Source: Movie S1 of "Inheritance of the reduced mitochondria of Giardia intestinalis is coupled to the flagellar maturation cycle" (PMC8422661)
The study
The authors use light and electron microscopy to study the structure and inheritance of mitosomes, the tiny genomeless mitochondria-related organelles of the protist Giardia intestinalis. Each cell has about 40: 'central' ones in a short array between the two nuclei, and 'peripheral' ones scattered through the cytoplasm.

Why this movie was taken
To follow central mitosomes in living cells from a culture enriched for mitosis (albendazole treatment, then drug-free medium). Cells express the mitosomal targeting presequence of GrpE fused to Y-FAST, a tag that fluoresces on binding the added substrate HMBR (one methods passage instead names a GiDHFR fusion). Bright signal reports mitosomes, shown in greyscale. Confocal microscopy at 37 °C under anaerobic conditions, focused on the plane of the central mitosomes. Single panel; the drawn white outline is unexplained, presumably the cell edge. The methods give one image every 500 ms; no clock or scale bar is visible in the two frames seen.

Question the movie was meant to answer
How does the signal from the central mitosomes behave over time in a living cell from a mitosis-enriched culture?

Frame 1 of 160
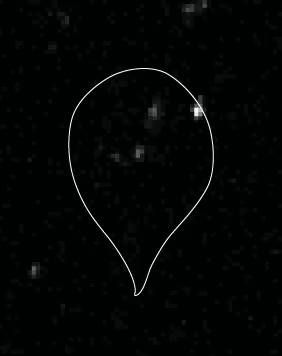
A Giardia trophozoite is shown alive, with its matrix-targeted Y-FAST reporter marking individual mitosomes. From other work, these double-membraned organelles have no genome or respiratory chain, and their main known job is assembling iron-sulphur clusters. The GrpE presequence directs the tag through their import machinery, so each signal reports mitosomes that have taken it up and bound HMBR. Central mitosomes sit near the flagellar basal bodies between the nuclei. In earlier work, mitosomes divided during mitosis rather than interphase, so the culture was enriched for mitosis. The movie asks whether the central group stays put, moves, splits or separates; at 500 ms per image, 160 frames would cover only about 80 s.

At the start, the cell's mitosomes appear as a few discrete foci. Two lie near the midline of the broad anterior half, one ahead of the other, and are the best candidates for central mitosomes; a fainter one lies beside the rear focus. The brightest, at the cell margin, is probably peripheral. Most of the roughly 40 mitosomes are missing, presumably because they lie outside this optical section or are too dim. Two midline foci could be separated groups or parts of one array, and without labelled nuclei or spindle the mitotic stage remains unknown.

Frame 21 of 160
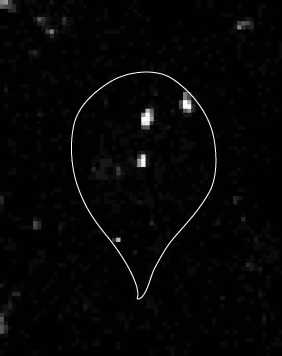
Over this interval, about 10 s at the stated rate, the cell holds its central mitosomes in a fixed arrangement while the whole body rocks back and forth several times. The line joining the two midline foci swings repeatedly, by as much as about 20 degrees in one to three images. The marginal mitosome swings with it, and the faint one beside the rear focus broadly follows, so the marginal one's apparent inward shifts are mostly cell rotation, which the outline does not follow. The midline spacing varies by only about 5% and the marginal-to-rear distance by even less. Free diffusion would have scrambled these distances; the midline mitosomes are probably anchored, in line with their known association with the basal body region.

Both midline foci brighten severalfold between frames 5 and 10, about 2.5 s, then stay bright, while the marginal mitosome changes much less. That is probably the cell tilting the midline groups into focus, since protein import is unlikely to act within seconds. The front focus often looks elongated, suggesting several unresolved mitosomes, but neither focus splits or separates. The small spot at the rear margin appears only now and may be noise.

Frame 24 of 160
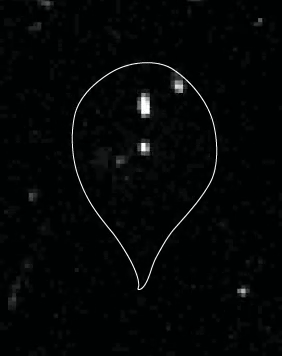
The trophozoite is still rocking as a whole, and its central mitosomes ride along without being pulled apart. Over about 1.5 s at the stated rate, the line between the two midline foci tips one way, back and over again from one image to the next, yet their spacing stays nearly constant. The marginal and faint lateral mitosomes turn in the same sense, so the cell body is moving, not the organelles within it. Beating flagella probably drive this; a reversal at nearly every image means the true rhythm could be faster than the sampling.

The marginal mitosome dims sharply and partly recovers, and the rear midline one dims more mildly and recovers, while the front focus stays bright. Such quick, reversible and uneven changes fit mitosomes tilting through the optical section rather than losing reporter. The front focus remains elongated, but no division or separation is visible.

The small rear-margin spot lasted one image, supporting noise rather than a stable mitosome.

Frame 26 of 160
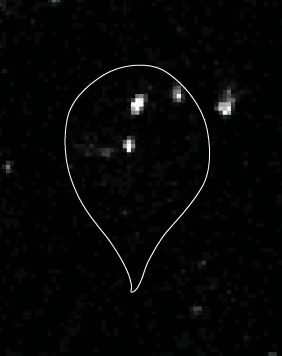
The trophozoite keeps turning with its mitosomes in place, and the central ones behave as parts fixed to one body. Over about 1 s at the stated rate, the line between the two midline foci swings by roughly 12 degrees, in the same direction at both steps. The marginal and faint lateral mitosomes swing by a similar angle, and all spacings hold to within a pixel or two. This swing takes two images without reversing, so the rocking is less regular than the image-by-image reversal noted before.

The front focus's long axis also tips with the cell. That supports a real elongated cluster, probably several mitosomes held in line by the basal body region, rather than blur. Neither midline focus divides or separates. The lateral mitosome sharpens, then fades and smears, as expected if it crosses the focal plane.

A bright focus appears beyond the outline. All four tracked mitosomes remain, so it is probably in a neighbouring cell moving into view.

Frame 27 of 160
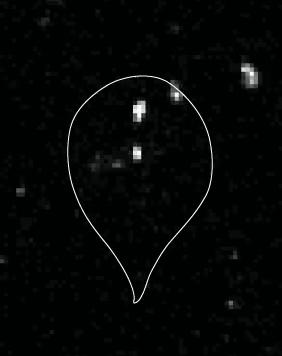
The trophozoite swings by about another 10 degrees and shifts slightly rearward within one image, about 0.5 s at the stated rate, again carrying its mitosomes as a fixed set. The line joining the two midline foci turns nearly parallel to the drawn cell axis, and the marginal and lateral mitosomes turn by similar angles, with spacings kept to within about a pixel. The marginal one now meets the outline because the outline shifts with the cell but does not turn. Neither central focus divides or separates, so the central mitosomes are still probably tethered, and the movement comes from the whole cell.

A fainter signal beyond the lateral mitosome turns with it at the same distance from the rear focus, so what I took for smearing was probably a second dim mitosome.

The outside focus moves away by nearly the central spacing and becomes elongated. It does not share this cell's rotation, which supports a neighbouring, probably swimming, cell.

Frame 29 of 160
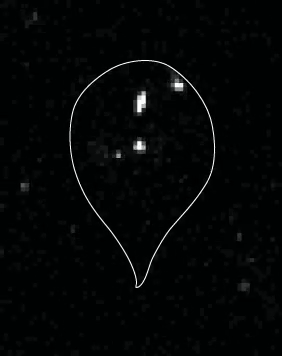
The trophozoite rocks once more and returns, with its central mitosomes carried along intact. Within about 1 s at the stated rate, the line joining the two midline foci tips by roughly 8 degrees and swings nearly all the way back. The marginal mitosome turns through a similar angle, the lateral one follows less exactly, and the midline spacing hardly changes. The front focus also tilts and rights itself, so it is probably a cluster held to the cell's internal skeleton. Neither focus splits or separates.

Signals outside the cell barely move during the first swing, so the body is turning against its surroundings, probably driven by its flagella. The cell then shifts forward on the return, but several outside signals shift similarly, so drift or fluid flow may contribute.

The dim second lateral mitosome persists faintly, supporting its identity. The bright neighbouring focus is gone after one image, consistent with another cell swimming out of the plane or field.

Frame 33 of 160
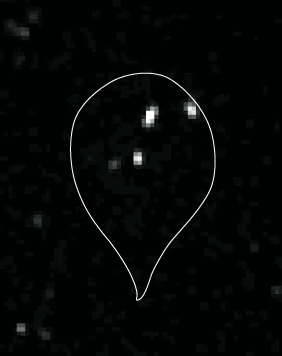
The trophozoite makes its largest single swing of this stretch, and the central mitosomes are again carried through it without separating. Over about 2 s at the stated rate, the line between the midline foci first tips several degrees one way, returns slowly over two images, then turns about 15 degrees in the last image. The marginal mitosome turns by about as much, the lateral one by somewhat less, and the spacings hold.

The front cluster's long axis tips both ways with the cell, consistent with anchoring to a shared internal scaffold. It looks briefly double-lobed after the first swing but is compact again in the next image, so this is probably unresolved mitosomes, not division.

Signals outside the cell do not follow the last turn, so the cell itself is rotating, probably under flagellar force. Several do appear to turn with it in the first swing and share the later forward and rearward shifts, so drift or flow probably contributes there.

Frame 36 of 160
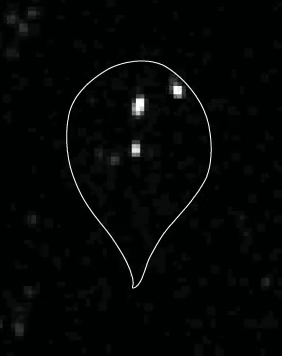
The trophozoite reverses the large swing of the previous note, and its central mitosomes come back with it intact. Within one image, about 0.5 s at the stated rate, the line between the midline foci turns back by about 18 degrees, pauses for an image, then swings about 6 degrees the other way. The marginal and lateral mitosomes turn back by about 20 degrees too, and spacings hold to within about a pixel.

The front cluster's long axis tips over, straightens, then leans back with the cell, which again favours a short row of mitosomes held by an internal scaffold, probably around the basal bodies. Neither central focus splits or separates. The dim second lateral mitosome reappears at its former distance, having turned with the cell.

Outside signals do not share the fast reversal, so the cell itself turns, probably under flagellar force. They do share the final forward shift, which therefore probably includes drift or flow.

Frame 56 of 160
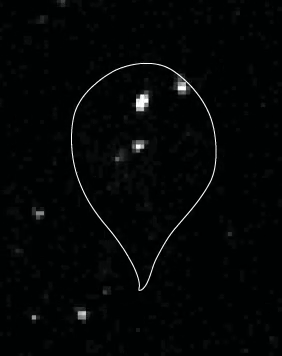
The trophozoite keeps rocking hard over about 10 s at the stated rate, and its central mitosomes end up almost where they began. The marginal mitosome swings by about 20 degrees or more between neighbouring images, for example forward at frame 40 and back at frame 48, with another fast reversal of about 17 degrees at frame 55. The midline pair turns the same way each time by a similar or somewhat smaller angle. Reversals this quick mean the images probably undersample the motion, which fits flagellar beating although no flagellum is labelled.

Through all of this the midline spacing stays within about 5% and the marginal-to-rear distance within about 3%. The front cluster's long axis also broadly keeps its angle to the rest of the set, again favouring anchorage to a shared scaffold. The rear focus sometimes stretches crosswise and dims while the front one stays bright, so it too may hold several mitosomes, or be smeared by motion. Neither focus divides or separates lastingly, but 10 s is too short for this to tell the mitotic stage.

Signals outside move independently, probably in neighbouring cells; the second lateral mitosome fades and returns, likely by crossing the focal plane.

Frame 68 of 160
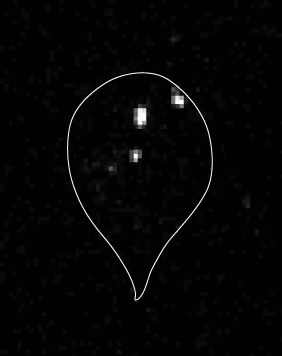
The trophozoite rocks more gently over about 6 s at the stated rate, and its central mitosomes stay together as a fixed pair. The marginal mitosome swings back about 6 degrees around the rear focus by frame 60, forward about 18 by frame 65, then back about 9 in one image and a little further by frame 67. The midline pair turns broadly the same way. Flagellar beating probably still drives this.

From about frame 65 the two midline foci lie roughly 7% closer than before. The marginal mitosome comes closer to the rear focus at the same moment, by about 3 to 5%, so the whole set is foreshortened. That points to the cell tilting relative to the optical plane rather than to the central mitosomes moving together, and it is certainly not separation. The front cluster leans back, then forward, then straightens, broadly with the cell, and neither focus splits.

The lateral mitosome persists faintly. Dim signals beyond it appear at inconsistent distances, which weakens my case for a single second lateral mitosome.

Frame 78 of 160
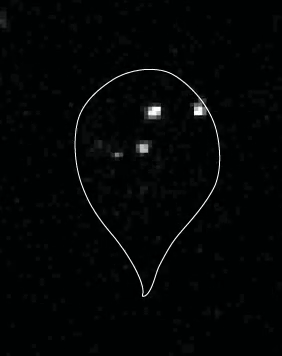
The trophozoite rocks harder over about 5 s at the stated rate, and its central mitosomes stay grouped without separating. After smaller swings, the midline pair and the marginal mitosome turn back by about 20 degrees at frame 74. Within the next image, about 0.5 s, the midline pair then turns forward about 30 degrees and the marginal one about 27, the fastest turn so far. Such close agreement means the whole body is turning, probably under flagellar force.

At frame 76 the agreement loosens: the midline line returns by about 24 degrees but the marginal mitosome by only about 11. Both the midline spacing and the marginal-to-rear distance are at their shortest in that image and then partly recover or stay slightly short. Out-of-plane tilt would explain this shared shortening, though some local shift of the front cluster is possible. The cell swings forward again by frame 78.

The front cluster changes from lengthwise to crosswise by then, more than the cell turned, so its shape is weaker evidence for a rigid row than I suggested. The rear focus is briefly oblique, then compact, so neither divides. A dim second lateral mitosome recurs at a steady distance and turns with the cell, partly restoring that case.

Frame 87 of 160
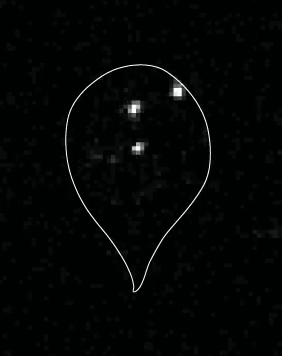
The trophozoite makes one of its strongest turns so far, then settles into gentler rocking, and its central mitosomes stay paired throughout. Within one image, about 0.5 s at the stated rate, the midline pair and the marginal mitosome both turn about 27 degrees; the lateral ones turn slightly more. Such close agreement favours whole-body rotation, probably flagellar. By frame 83 the cell turns partway back, then varies by under 10 degrees. The midline spacing wavers by about a pixel without trend.

The front cluster changes from crosswise to lengthwise, again more than the cell turned. At frames 83 and 84 it shows a dim extension toward the rear, perhaps another mitosome in the cluster, but this fades by frame 87, so it is not evidence of division.

The lateral mitosome ends about two pixels further forward relative to the pair. It is dim, so tilt or noise could explain this, though peripheral mitosomes may be less tightly held. The second lateral signal shares the large turn, strengthening its identity.

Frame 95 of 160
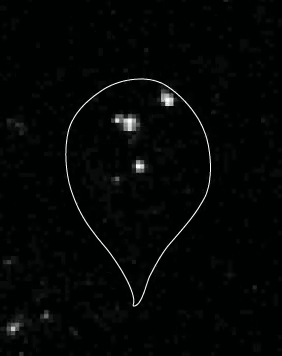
The trophozoite keeps rocking over about 4 s at the stated rate, and its front central cluster now resolves into two parts. The midline line and the marginal mitosome turn one way by about 8 degrees at frame 88, then back by about 20 within one image at frame 89. Later swings match less closely. The lateral mitosome broadly follows, and the midline spacing changes by no more than about a tenth, so the two central groups stay together.

From frame 91 the front focus shows a companion on its anterior side, about a fifth of the midline spacing away. By frame 95 it is a distinct spot nearly a third of that spacing away, having swung roughly 40 degrees around the main focus while the cell's net turn was only about 5. Central mitosomes may therefore be tethered with some local freedom, though tilt could also rearrange unresolved neighbours. The cluster looked double-lobed before, so this is not evidence of division.

A dim signal recurs behind the front focus, supporting the extra mitosome I suspected at frames 83 and 84. Signals from probable neighbouring cells enter from outside and move independently.

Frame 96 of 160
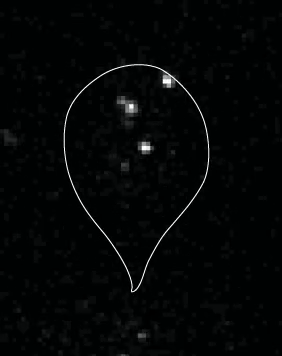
The trophozoite moves forward within one image, about 0.5 s at the stated rate, and carries its two central groups with it. All the tracked mitosomes advance by roughly three to four pixels, while a dim signal beside the cell moves rearward. This step is therefore more likely the cell's own flagellar movement than shared drift, although that signal may belong to another swimming cell. The midline pair turns about 6 degrees and the marginal mitosome about 5; the dim lateral one turns more. The midline spacing is essentially unchanged.

The front cluster keeps its anterior companion, now dimmer and slightly closer to the main focus, so the partial separation seen at frame 95 is not progressing. The companion's direction changes slightly against the cell's turn, but by less than a pixel. The dim signal behind the front focus is clearer, supporting a third mitosome or subgroup there. The cluster is probably several tethered mitosomes passing through focus, with no sign of division.

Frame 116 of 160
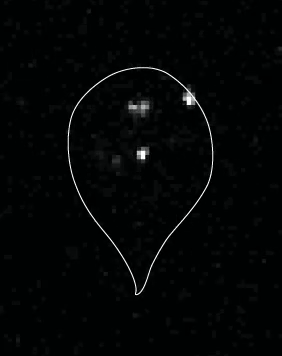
The trophozoite goes on rocking over roughly 10 s at the stated rate, while its front central cluster stays resolved into two parts. The marginal mitosome still swings around the rear focus by 15 to 20 degrees between some neighbouring images, and much of the difference in angle between the first and last images is this rocking rather than a steady turn. The main front group keeps nearly the same distance from the rear one and from the marginal mitosome, so they remain linked to the same moving body.

Within the front cluster, the companion moves round from antero-lateral to beside the main focus, changing its angle to the rest of the set by about 35 degrees. Their gap rises slightly, from about a quarter to nearly a third of the midline spacing, while the companion draws about 15% further from the marginal mitosome. Both parts are similarly bright by the end, and the companion is present throughout, which makes brief passage through focus a weaker explanation than I gave at frame 96. Probably separate mitosomes are rearranging under a loose tether, although cell roll could contribute. Early partitioning is possible, but without a spindle marker it remains a guess.

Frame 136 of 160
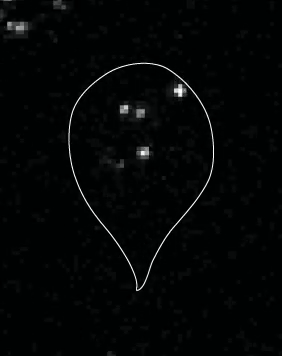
The trophozoite keeps rocking over about 10 s at the stated rate, and its front central cluster persists as two separate groups. The marginal mitosome still swings by about 14 degrees between some neighbouring images, slightly less than before. The gap between the front groups varies from one image to the next, between about a quarter and just under a half of the midline spacing, and averages about a third without a lasting trend. That fits neighbours held on loose tethers better than the steady drawing apart expected of active segregation, although early partitioning remains possible.

The companion keeps nearly constant distances from both the rear focus and the marginal mitosome, so it moves with the cell at this stage. The main front group dims and blurs for an image or two at a time, for example at frames 128, 132 and 133, and recovers between, sometimes while the companion is bright. Such quick reversals are most likely focus changes rather than exchanged reporter, and they probably account for much of the scatter in the gap.

Paired mitosome signals enter ahead of the cell and move independently, probably in a neighbouring trophozoite.

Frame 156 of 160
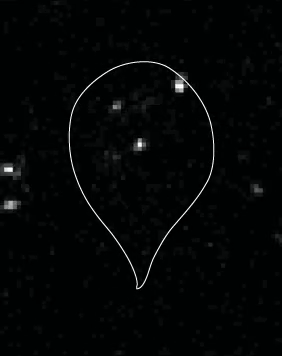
The trophozoite's two front central groups move further apart over about 10 s at the stated rate, while whole-body rocking, probably flagellar, continues. Averaged over a few images, their gap grows from about 40% to about 60% of the original midline spacing, mostly between frames 141 and 152, with scatter from image to image but no lasting return. This is the clearest spreading so far, and early partitioning becomes more plausible.

The companion draws about 12% further from the marginal mitosome while the main front group comes slightly closer to it, so rotation in the image plane cannot explain the spreading. Probably the front groups are shifting sideways on loose tethers, perhaps carried by separating basal bodies or axonemes, but neither is labelled.

The cell also seems to tilt or roll. The main front group is often dim and diffuse, nearly vanishing in the last image, and the rear focus fades from about frame 145 and recovers only intermittently. The marginal mitosome stays bright, so general bleaching is unlikely. The main front group now lies about 10% nearer the rear focus, and the marginal mitosome a few percent nearer, as foreshortening would give. Such a roll could contribute to the widening gap. The rear focus does not lastingly split.

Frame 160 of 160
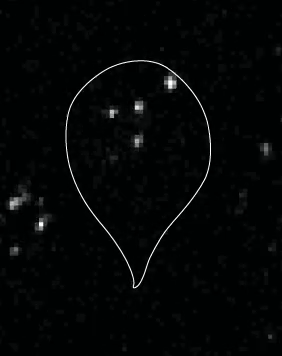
The trophozoite ends the movie with its front central mitosomes still divided into two side-by-side groups, which hold their separation without extending it. Over about 2 s at the stated rate, their gap stays near 60% of the original midline spacing. The main front group regains focus within one image and ends bright, so its dimming was probably out-of-plane tilt, and the wide gap was not an artefact of its diffuse signal.

The whole cell still rocks slightly, the marginal mitosome turning by only a few degrees. Both front groups lie closer to the rear focus than before, and the marginal mitosome slightly closer too, so the cell probably remains tilted. The companion nevertheless keeps its increased distance from the marginal mitosome, so its sideways displacement persists.

Over about 80 s, then, one compact front group has resolved into two while the rear group stays single. Local rearrangement on loose tethers, early partitioning with duplicating basal bodies, or a roll that reveals clusters already lying side by side could explain this. No nuclei or spindle are labelled to decide, and no mitosome is seen dividing.

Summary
Giardia's mitosomes make iron-sulphur clusters and lack a genome, so a daughter cell must inherit existing ones. From other work, the central array lies beside the basal bodies between the nuclei. Here the GrpE-Y-FAST reporter shows only a few of about 40 mitosomes: two probable central foci, one ahead of the other, a bright marginal one and dim lateral ones.

Times assume 500 ms per image. For the first 45 s the cell rocks, probably under flagellar force, and carries these mitosomes almost as one set, including turns of about 27 to 30 degrees within one image. The front focus changes shape but never lastingly separates.

From about 45 s (frame 91) the front cluster shows a companion. Their gap is about a quarter to a third of the original midline spacing until about 67 s. It then widens to about 60% by 75 s and holds there to the end (79.5 s). The companion swings from ahead of the main front group to beside it. The rear focus stays single. In the last 10 to 20 s the central foci fade repeatedly while the marginal mitosome stays bright.

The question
The movie answers partly. The central signal keeps its place within the rocking cell, then its front group resolves into two parts that end side by side. Frames 1, 27 and 68 show one front focus; frame 96 shows a close companion, and frame 160 two clear foci. The net spreading outlasts individual rocking swings, and the companion moves about a third further from the marginal mitosome while the marginal-to-rear distance changes only about 5%, so rotation in the image plane cannot explain it.

Roll in depth is harder to exclude. The fading of the central foci and their shortened distances to the rear focus suggest that the cell tilts late on. A rigid set of mitosomes could roughly give the observed positions after frame 91, but only with tilts near 30 degrees and depth differences approaching half the marginal-to-rear distance, which would be hard to keep in one thin optical section.

Earlier work found that central mitosomes divide only in prophase, forming a V-shaped pair of arrays that stays with the basal bodies (PMC5377515), and that mitosomes in trophozoites showed no significant movement over 30 minutes (PMC5142787). The spreading fits early partitioning in that light. Without markers for nuclei, spindle or basal bodies, neither mitosis nor active segregation is shown. No single mitosome is seen dividing.

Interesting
1. The front group resolves into two while the rear focus stays single. Perhaps only the front group is tied to basal bodies being repositioned, and the rear one is ordinary or peripheral. A reconstruction from the same study shows central mitosomes as two clusters on fibrils beside the axonemes, so a roll might instead uncover two clusters that first overlapped. Confidence is low; I assigned both foci as central by position alone. Co-imaging basal-body, axoneme and nuclear markers in three dimensions would test this.

2. The marginal mitosome keeps nearly its original distance from the rear focus over 80 s, so this peripheral mitosome is probably restrained rather than freely diffusing. The restraint is fairly clear, but its cause is unknown; microtubules, endoplasmic reticulum or crowded cytoplasm could hold it. Tracking many peripheral mitosomes in three dimensions, with and without disruption of each structure, would separate these.

3. The cell rocks throughout, and its central groups end up rearranged. Dividing Giardia detach and move rapidly as their adhesive disc disassembles (PMC5377515), so the rocking would suit a mitotic cell but does not prove one. Flagellar forces might also shift loosely tethered mitosomes, so the spreading could be mechanical. Confidence is low. Compare interphase and mitotic cells, with flagellar beating intact or blocked, using faster imaging.

